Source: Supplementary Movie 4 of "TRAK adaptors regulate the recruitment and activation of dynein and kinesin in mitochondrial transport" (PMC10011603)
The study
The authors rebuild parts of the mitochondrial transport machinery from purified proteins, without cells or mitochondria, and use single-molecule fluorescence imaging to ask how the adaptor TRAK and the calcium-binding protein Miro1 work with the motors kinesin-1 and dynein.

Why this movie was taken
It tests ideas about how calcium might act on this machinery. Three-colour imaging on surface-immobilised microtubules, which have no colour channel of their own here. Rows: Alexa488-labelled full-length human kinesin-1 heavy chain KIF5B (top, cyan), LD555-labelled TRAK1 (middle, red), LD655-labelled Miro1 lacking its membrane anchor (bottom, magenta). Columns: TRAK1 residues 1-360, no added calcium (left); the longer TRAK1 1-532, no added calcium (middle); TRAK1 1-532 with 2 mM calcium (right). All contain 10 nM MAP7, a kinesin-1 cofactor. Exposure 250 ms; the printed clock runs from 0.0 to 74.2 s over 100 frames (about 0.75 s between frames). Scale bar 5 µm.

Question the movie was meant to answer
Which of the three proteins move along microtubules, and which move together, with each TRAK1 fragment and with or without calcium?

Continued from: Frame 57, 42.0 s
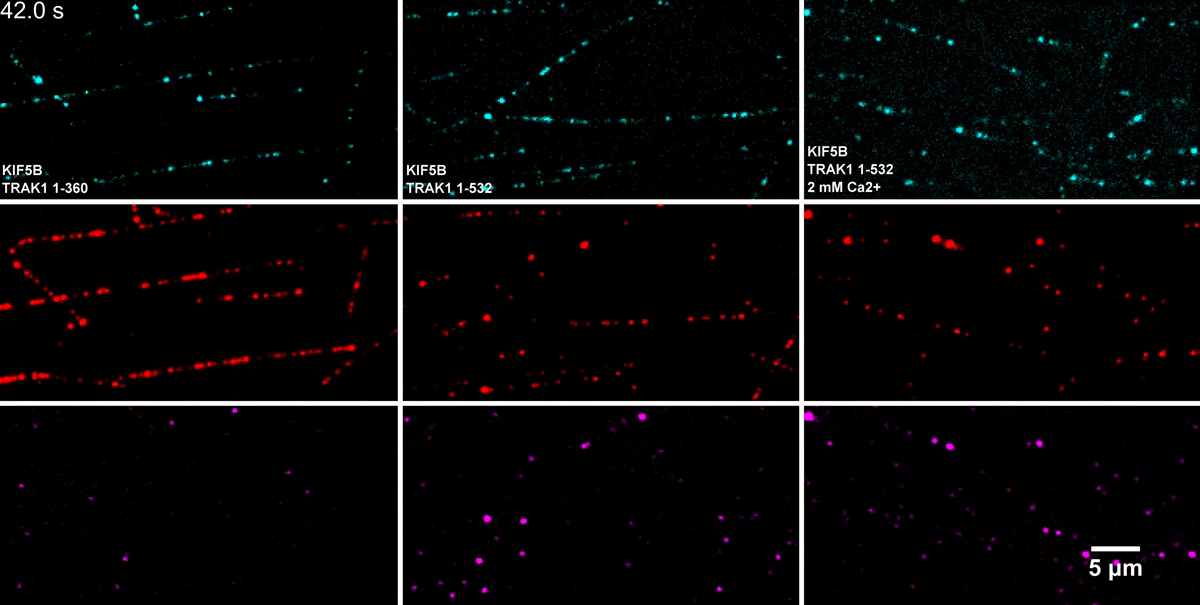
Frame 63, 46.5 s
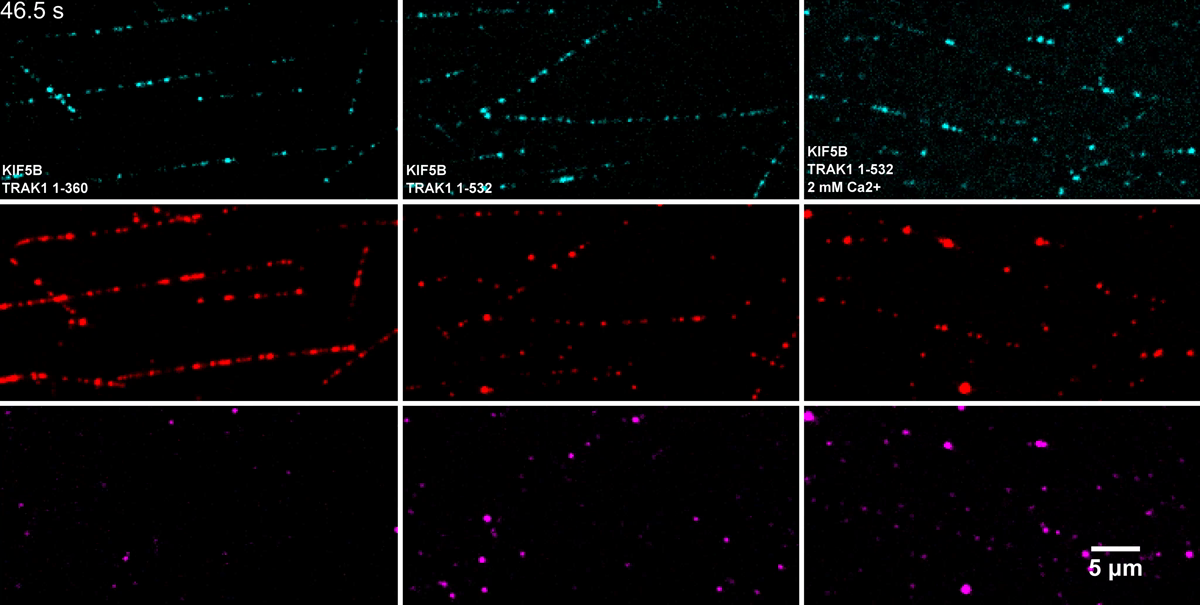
Calcium still leaves TRAK1 1-532 and Miro1 moving as a unit. One of the two particles that separated near 42 s travels roughly 3 µm away from the other at about 0.7 µm/s, both proteins in register, so it was only held up temporarily. At 46.5 s a very bright TRAK1–Miro1 particle appears elsewhere in a single step, without similarly bright KIF5B. It probably landed from solution, so it is evidence of association, perhaps aggregation, not transport.

Without calcium, the crowded spot on the oblique microtubule also resolves: a Miro1–TRAK1 pair advances about 1.7 µm, leaving another Miro1 spot behind, which again favours queuing over fusion. On the long track another Miro1 spot covers about 2.5 µm, ending on bright TRAK1. The former leader vanishes in one step at about 42.8 s, over 3 µm short of the stationary assembly at the track end, so it detached or bleached rather than merging with it.

With TRAK1 1-360, the row on the oblique microtubule drains toward the crossing, where TRAK1 and KIF5B gather again. Miro1 does not follow.

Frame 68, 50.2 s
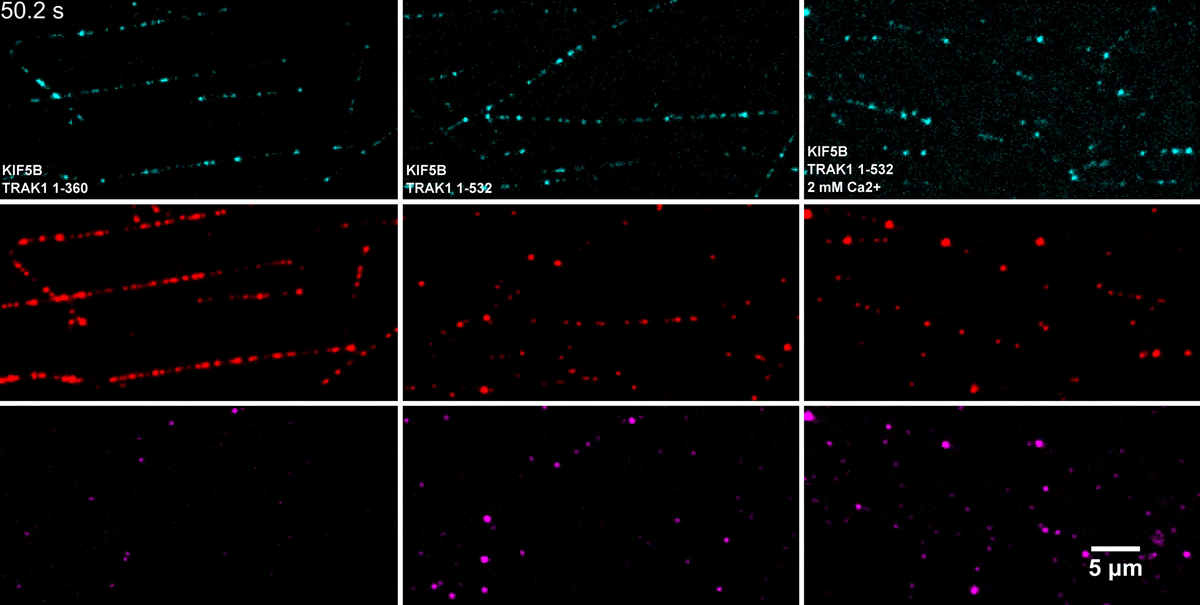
Calcium-exposed TRAK1 1-532 and Miro1 still travel together: one particle moves steadily for nearly 2 µm at about 0.5 µm/s, both proteins in register. The very bright particle that landed at 46.5 s creeps nearly 1 µm in one direction, at about 0.25 µm/s, in both channels, and its TRAK1 dims. Without clear KIF5B there, slow drift while loosely held is as likely as motor stepping, so I still would not count it as transport.

Without calcium the pace is similar. A Miro1–TRAK1 pair on the long track covers about 2 µm, and the pair on the oblique microtubule advances another 1.7 µm. Fainter Miro1 puncta now trail the oblique pair along the KIF5B-bearing filament, with little TRAK1 visible at them; unlabelled or bleached TRAK1, or direct contact with the motor, could explain that.

With TRAK1 1-360, puncta fill the curved microtubule while KIF5B and TRAK1 gather at the crossing, consistent with the roadblock refilling. A new Miro1 spot lands by 48 s away from any decorated track and stays there, probably stuck to the glass.

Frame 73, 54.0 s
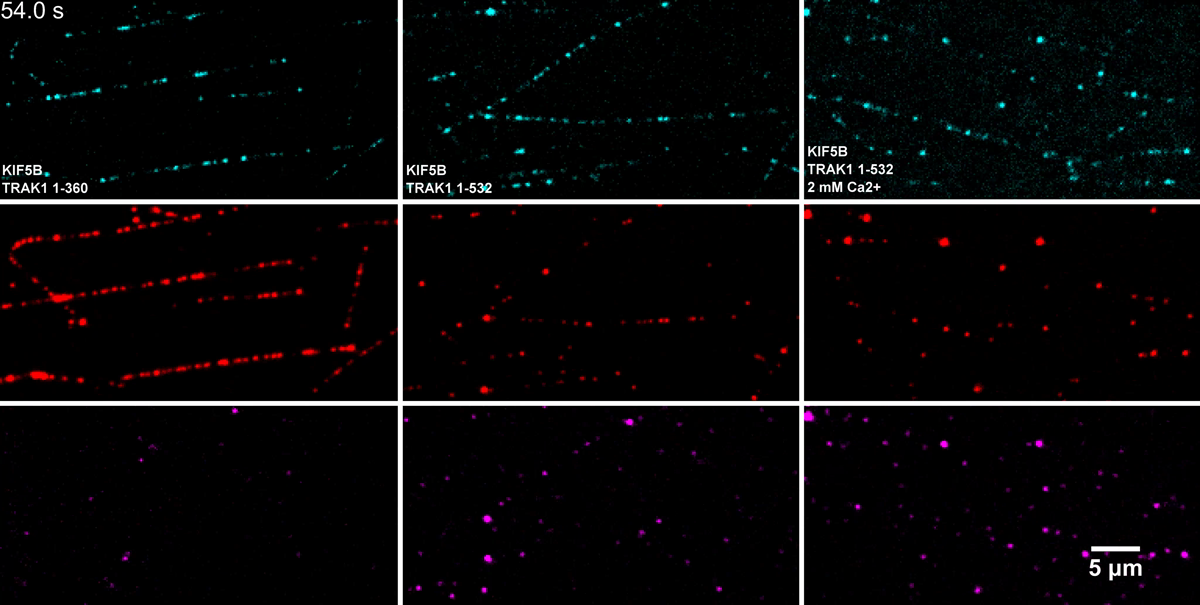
TRAK1 1-532 and Miro1 keep travelling as one unit without calcium. A Miro1 spot on the long track moves nearly 2 µm at about 0.5 µm/s, with TRAK1 in register. The pair on the oblique microtubule covers about 1.5 µm, mostly before 52 s, then stalls with both proteins still together, so stopping does not require Miro1 release.

In calcium, the particle that broke away from its neighbour near 41 s keeps running, about 3 µm here at roughly 0.8 µm/s. TRAK1 stays bright and a dimmer Miro1 spot stays with it, so the pair has held together for about 9 µm. KIF5B spreads several micrometres along another microtubule from a bright cluster, with TRAK1 puncta strung along it. Another bright TRAK1–Miro1 particle is seen only at 53.2 s, consistent with brief contact by a complex already formed in solution.

With TRAK1 1-360, KIF5B queued on the curved microtubule clears into the crossing by 51.8 s. By 54 s, KIF5B lines the other microtubule mainly on the side where its motors approach, as if they too are queuing behind the crossing. Much TRAK1 remains there, and Miro1 makes no run.

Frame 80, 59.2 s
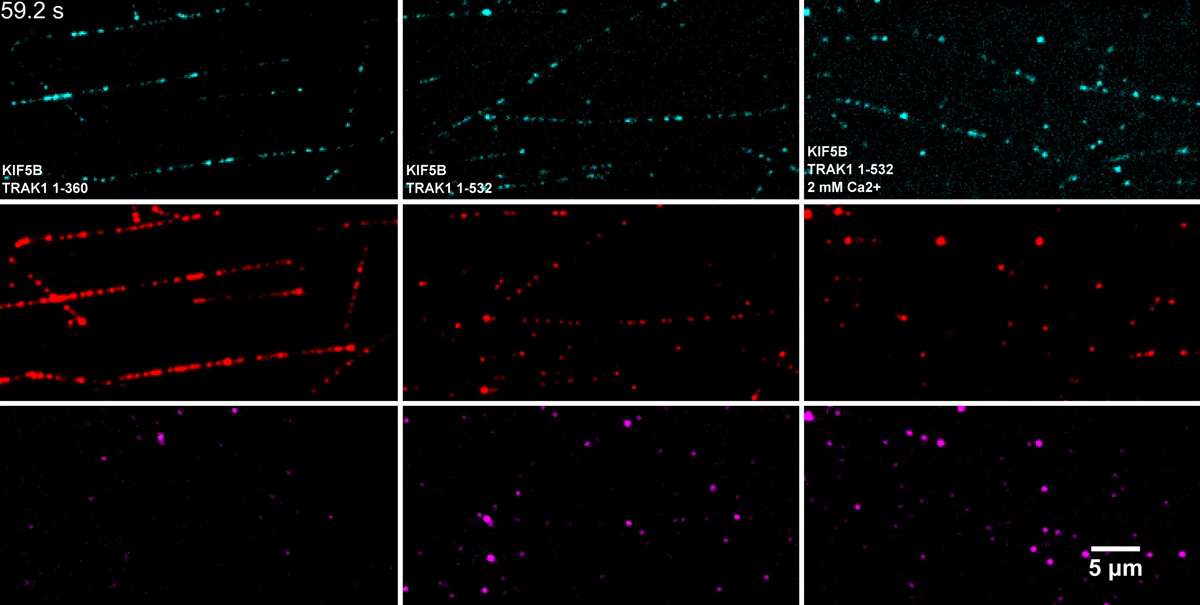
Without calcium, a stalled TRAK1 1-532–Miro1 pair recovers: on the oblique microtubule it advances about 3.4 µm in 5.2 s (roughly 0.65 µm/s), both proteins in register, so the stall was a reversible pause of an intact complex. On the long track two Miro1 spots close up, probably one catching the other, while a row of fainter Miro1 appears near 57 s and largely fades by 58.5 s, perhaps from brief binding.

In calcium, the joint run also continues. The TRAK1–Miro1 particle that set off near 41 s covers another 3 µm or so at about 0.65 µm/s, both proteins in register, and nears the edge of the field. It has carried Miro1 more than 10 µm in about 18 s. The bright particle that landed at 46.5 s is lost in stages: TRAK1 drops sharply at 54.8 s, Miro1 fades a frame or two later, and both are gone by 59 s. Bleaching or piecemeal disassembly fits better than one clean detachment. KIF5B lines another track without matching Miro1, consistent with unaccompanied motors.

With TRAK1 1-360, the crossing leaks along another route: TRAK1 fills the limb beyond it by 57 s, with some KIF5B, then spaces out, while KIF5B gathers again at the crossing. A bright Miro1 spot appears only at 59.2 s, too late to call transport.

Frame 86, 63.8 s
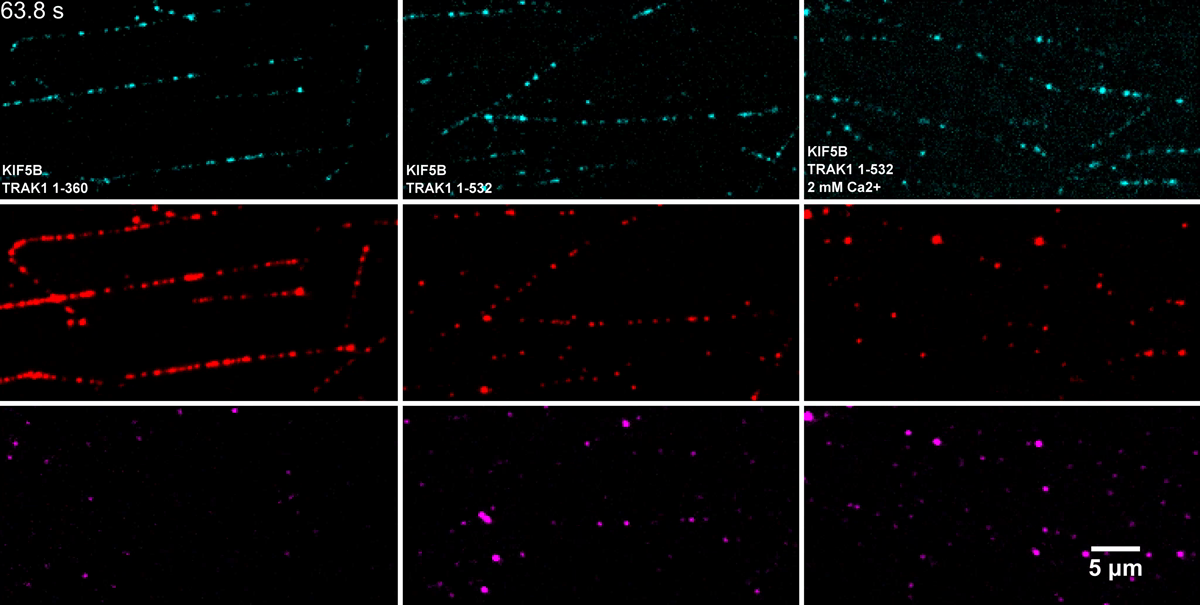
Without calcium, TRAK1 1-532 keeps delivering Miro1 along the long track. One Miro1 spot covers about 2 µm between 60.8 and 63.0 s (roughly 0.9 µm/s) with TRAK1 close by, and by 63.8 s two Miro1 spots sit there, both on TRAK1. Farther along, where two spots had closed up, a Miro1 spot leaves the stationary one and moves more than 2 µm onward, again ending on TRAK1. This third separation supports temporary queuing over fusion.

In calcium, the long-running TRAK1–Miro1 particle leaves the field at 60 s. On another track a Miro1 spot with TRAK1 and KIF5B at the same place moves about 1.5 µm at roughly 0.35 µm/s, a slow run in which all three proteins can be seen together. A large TRAK1–Miro1 particle creeps about 0.4 µm. KIF5B newly lines an oblique track without matching Miro1.

With TRAK1 1-360, KIF5B disperses from the crossing by 60.8 s. TRAK1 drains from the side limb, leaving static puncta at its far end, where motors on that filament are headed, so complexes probably collect at its tip. The crossing stays crowded. The bright Miro1 spot disappears by 60.0 s: a brief landing, not transport.

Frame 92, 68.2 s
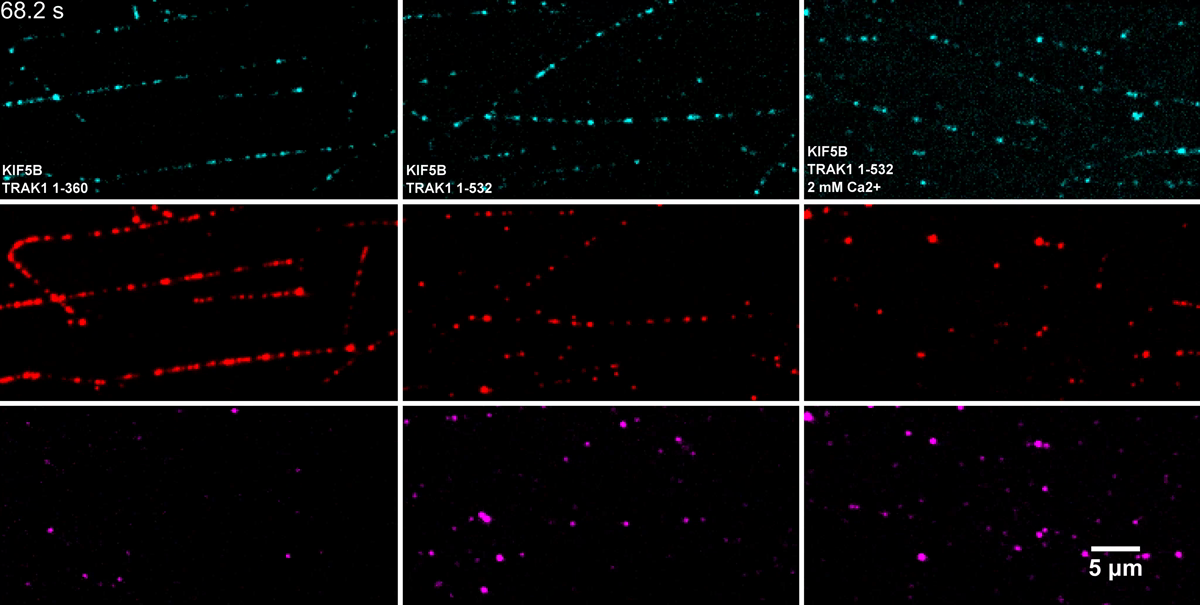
Calcium leaves TRAK1 1-532 and Miro1 able to move as well as bind. From 64.5 s a TRAK1–Miro1 pair walks about 2 µm at roughly 0.5 µm/s toward a bright three-protein spot at the end of its track. At 66.8 s a brighter Miro1 spot appears on another microtubule with KIF5B, TRAK1 joins the picture by 67.5 s, and all three advance about 1.2 µm in 1.5 s into a spot that already holds them. Both arrivals show how three-protein assemblies build up where motors run out of track. Another two-protein particle appears at 64.5 s and is gone from both channels by 66.0 s, so it probably landed and left as a unit.

Without calcium, the Miro1–TRAK1 pair on the long track covers nearly 3 µm at about 0.65 µm/s. KIF5B fills the oblique microtubule much farther along, but TRAK1 and Miro1 are sparse there, so motor supply alone does not set Miro1 traffic. The large Miro1 assemblies stay put.

With TRAK1 1-360, the crossing refills: KIF5B forms a bright, persistent patch from 66.0 s while TRAK1 spills into the side limb and then spaces out. A crowded TRAK1 stretch on the main track also loosens. Miro1 only flashes or sticks in place beside this traffic.

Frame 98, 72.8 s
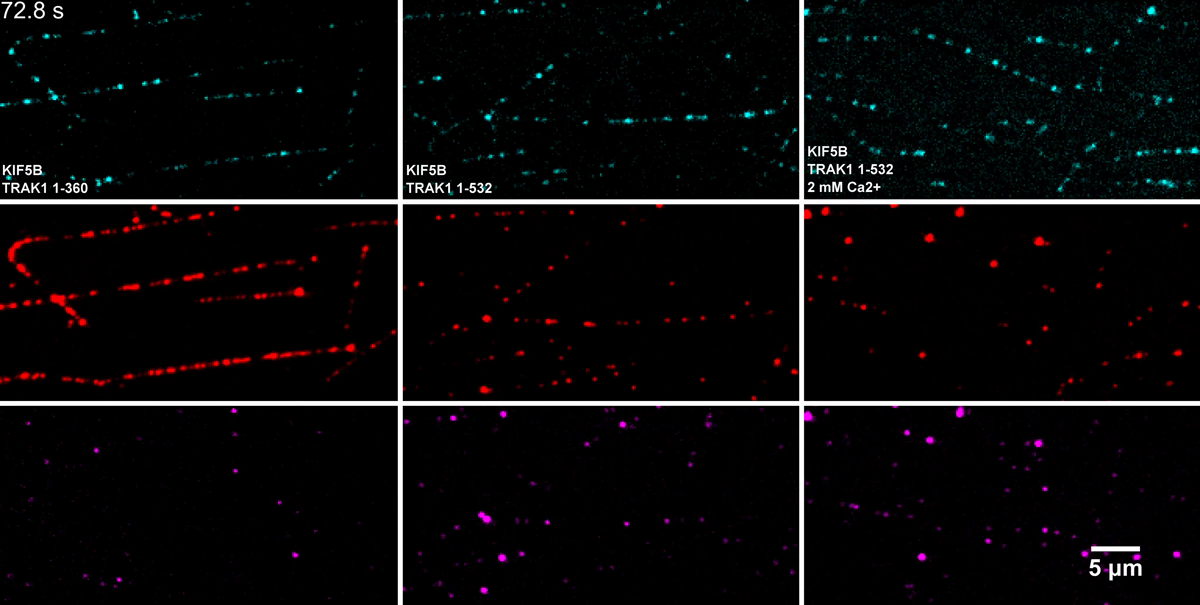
In calcium, a Miro1 spot runs about 3 µm along a KIF5B-decorated microtubule at roughly 0.7 µm/s, with no TRAK1 detectable beside it. It may ride on unlabelled or bleached TRAK1; direct binding to the motor is less likely, since Miro1 beside TRAK1 1-360 almost never runs on tracks full of KIF5B. TRAK1 puncta line up with KIF5B on other tracks. A large TRAK1–Miro1 particle at the field edge shows again near 72 s. It has come and gone at that spot since the start, so it is probably one tethered object moving in and out of view, not a fresh landing.

Without calcium, the Miro1–TRAK1 pair on the long track moves on about 2.5 µm, and new Miro1 spots appear on that track. A Miro1 spot covers about 5 µm of the oblique microtubule at 0.9 µm/s, again with little TRAK1 visible. Another lands near 69 s on a separate track and moves about 2 µm. KIF5B thins on the oblique microtubule, suggesting that motor occupancy there comes in waves.

With TRAK1 1-360, the KIF5B patch at the crossing dims. A TRAK1 spot appears by 69.8 s near the end of the main track that motors leave from and then holds, so it landed rather than walked there. The short track keeps a bright, fixed TRAK1 spot at its other, arrival end, probably complexes collecting at the plus end. Miro1 makes no run.

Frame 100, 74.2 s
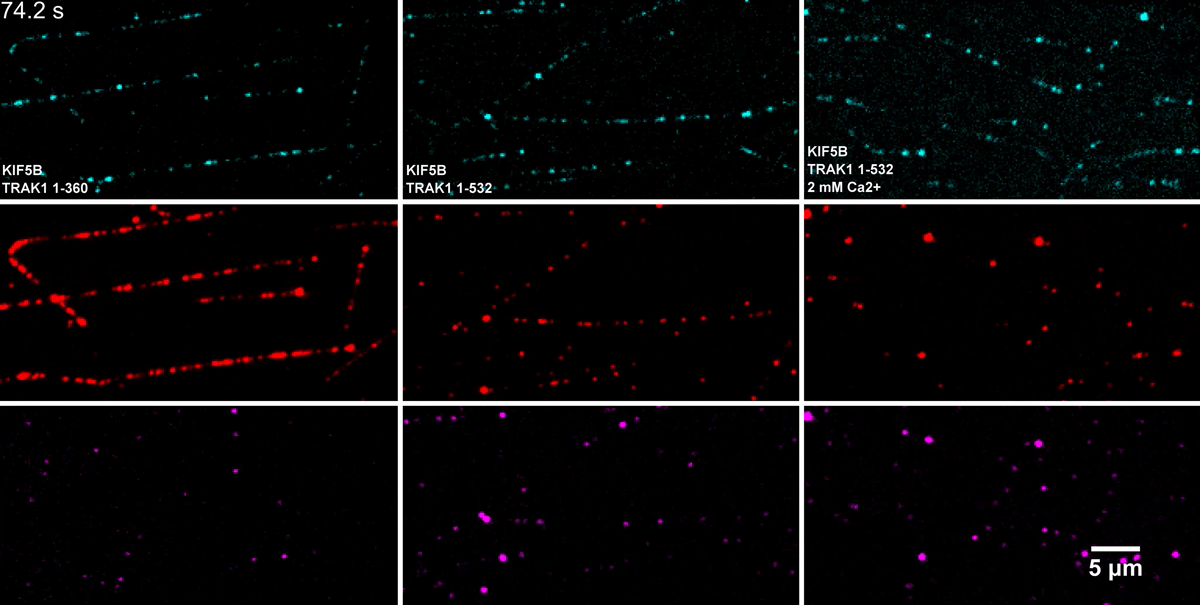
In calcium, Miro1 is still moving at the end: the spot without visible TRAK1 goes another 1.5 µm at about 1 µm/s. The large TRAK1–Miro1 particle at the field edge is gone from both channels again by 74.2 s. Because it has come and gone there repeatedly, this is probably a tethered object leaving view, and says nothing about how calcium affects the pair. KIF5B thins along the oblique track.

Without calcium, KIF5B spreads more evenly along the long track, with spaced TRAK1 and fainter Miro1, while the large assemblies remain fixed. A short Miro1 row now also traces another KIF5B–TRAK1 track.

With TRAK1 1-360, the dense traffic persists. One Miro1 spot may shift about 1 µm along the lower track, but one step could equally be a replacement.

Overall, TRAK1 1-532 carries Miro1 with or without calcium, whereas TRAK1 1-360 moves with KIF5B largely without it. That fits mapping of the Miro1 site to TRAK1 residues 394–431 and calcium-independent binding in other work [PMC10746525]. These selected tracks cannot exclude a quantitative calcium effect.

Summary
Kinesin-1 (KIF5B) walks along microtubules carrying the adaptor TRAK1, and the longer TRAK1 also carries Miro1. In 2 mM calcium, a bright TRAK1 1-532–Miro1 assembly ran nearly 5 µm by 4.5 s at about 1 µm/s, then crept for the rest of the movie. A fainter pair ran some 30 µm from 0 to about 31 s at 0.97 µm/s, and another more than 10 µm from 41 to 60 s at about 0.6 µm/s. Without calcium, a slow pair (about 0.4 µm/s, 0–25 s) and faster runs of 0.8–0.9 µm/s (14–34 s) were followed by a pair that travelled over 20 µm from 33 to 74 s. Complexes paused and recovered with both proteins attached (54–59 s). Particles that met often separated again (32–42 s in calcium), suggesting queues rather than fusion. Others stopped where their track ended, building three-protein spots there. TRAK1 1-360 moved with KIF5B in dense traffic that repeatedly filled and drained a microtubule crossing, while Miro1 mostly landed, stuck or vanished. Joint runs in calcium went on late (59–68 s).

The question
Largely answered for motility. KIF5B and TRAK1 move together with either fragment. Miro1 makes long, clear runs with TRAK1 1-532, both without calcium (14–34 and 33–74 s) and with it (0–31, 41–60, 64–68 s), at overlapping speeds, so 2 mM calcium neither blocks transport nor obligatorily separates the pair. With TRAK1 1-360, Miro1 remains sparse despite heavy traffic, apart from one slide of about 3 µm (14–19 s) whose TRAK1 partner is ambiguous. Three-protein transport is visible at some runs (59–65 and 67–68 s in calcium) but less secure elsewhere because KIF5B is crowded or faint. One field per condition, with no calcium-treated 1-360 sample, cannot exclude calcium effects on frequency, speed or run length.

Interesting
TRAK1 1-360 signal on the tracks more than doubles over the movie while KIF5B rises by about two thirds, and bright TRAK1 persists at the ends that motors walk toward. TRAK1 may outlast its motor on the lattice or at plus ends. The build-up is clear but its cause is not, and the motor dye may bleach faster; marking polarity, measuring dwell times and omitting KIF5B would test it.

Several Miro1 spots run for micrometres without detectable TRAK1, in calcium (9–16 and 68–74 s) and without it (about 35–42 s). They may ride on unlabelled or bleached TRAK1. Direct transport by KIF5B seems less likely, because Miro1 almost never runs beside TRAK1 1-360. Omitting TRAK1, or measuring its labelled fraction, would decide.

Some TRAK1–Miro1 particles appear and disappear in both channels together (64.5–66 s in calcium), as preformed complexes or aggregates would. Others lose one protein first: TRAK1 at 54.8 s in calcium, Miro1 near 36.8 s without it. Exchange and bleaching look the same here; varying laser exposure and adding excess unlabelled Miro1 would separate them.

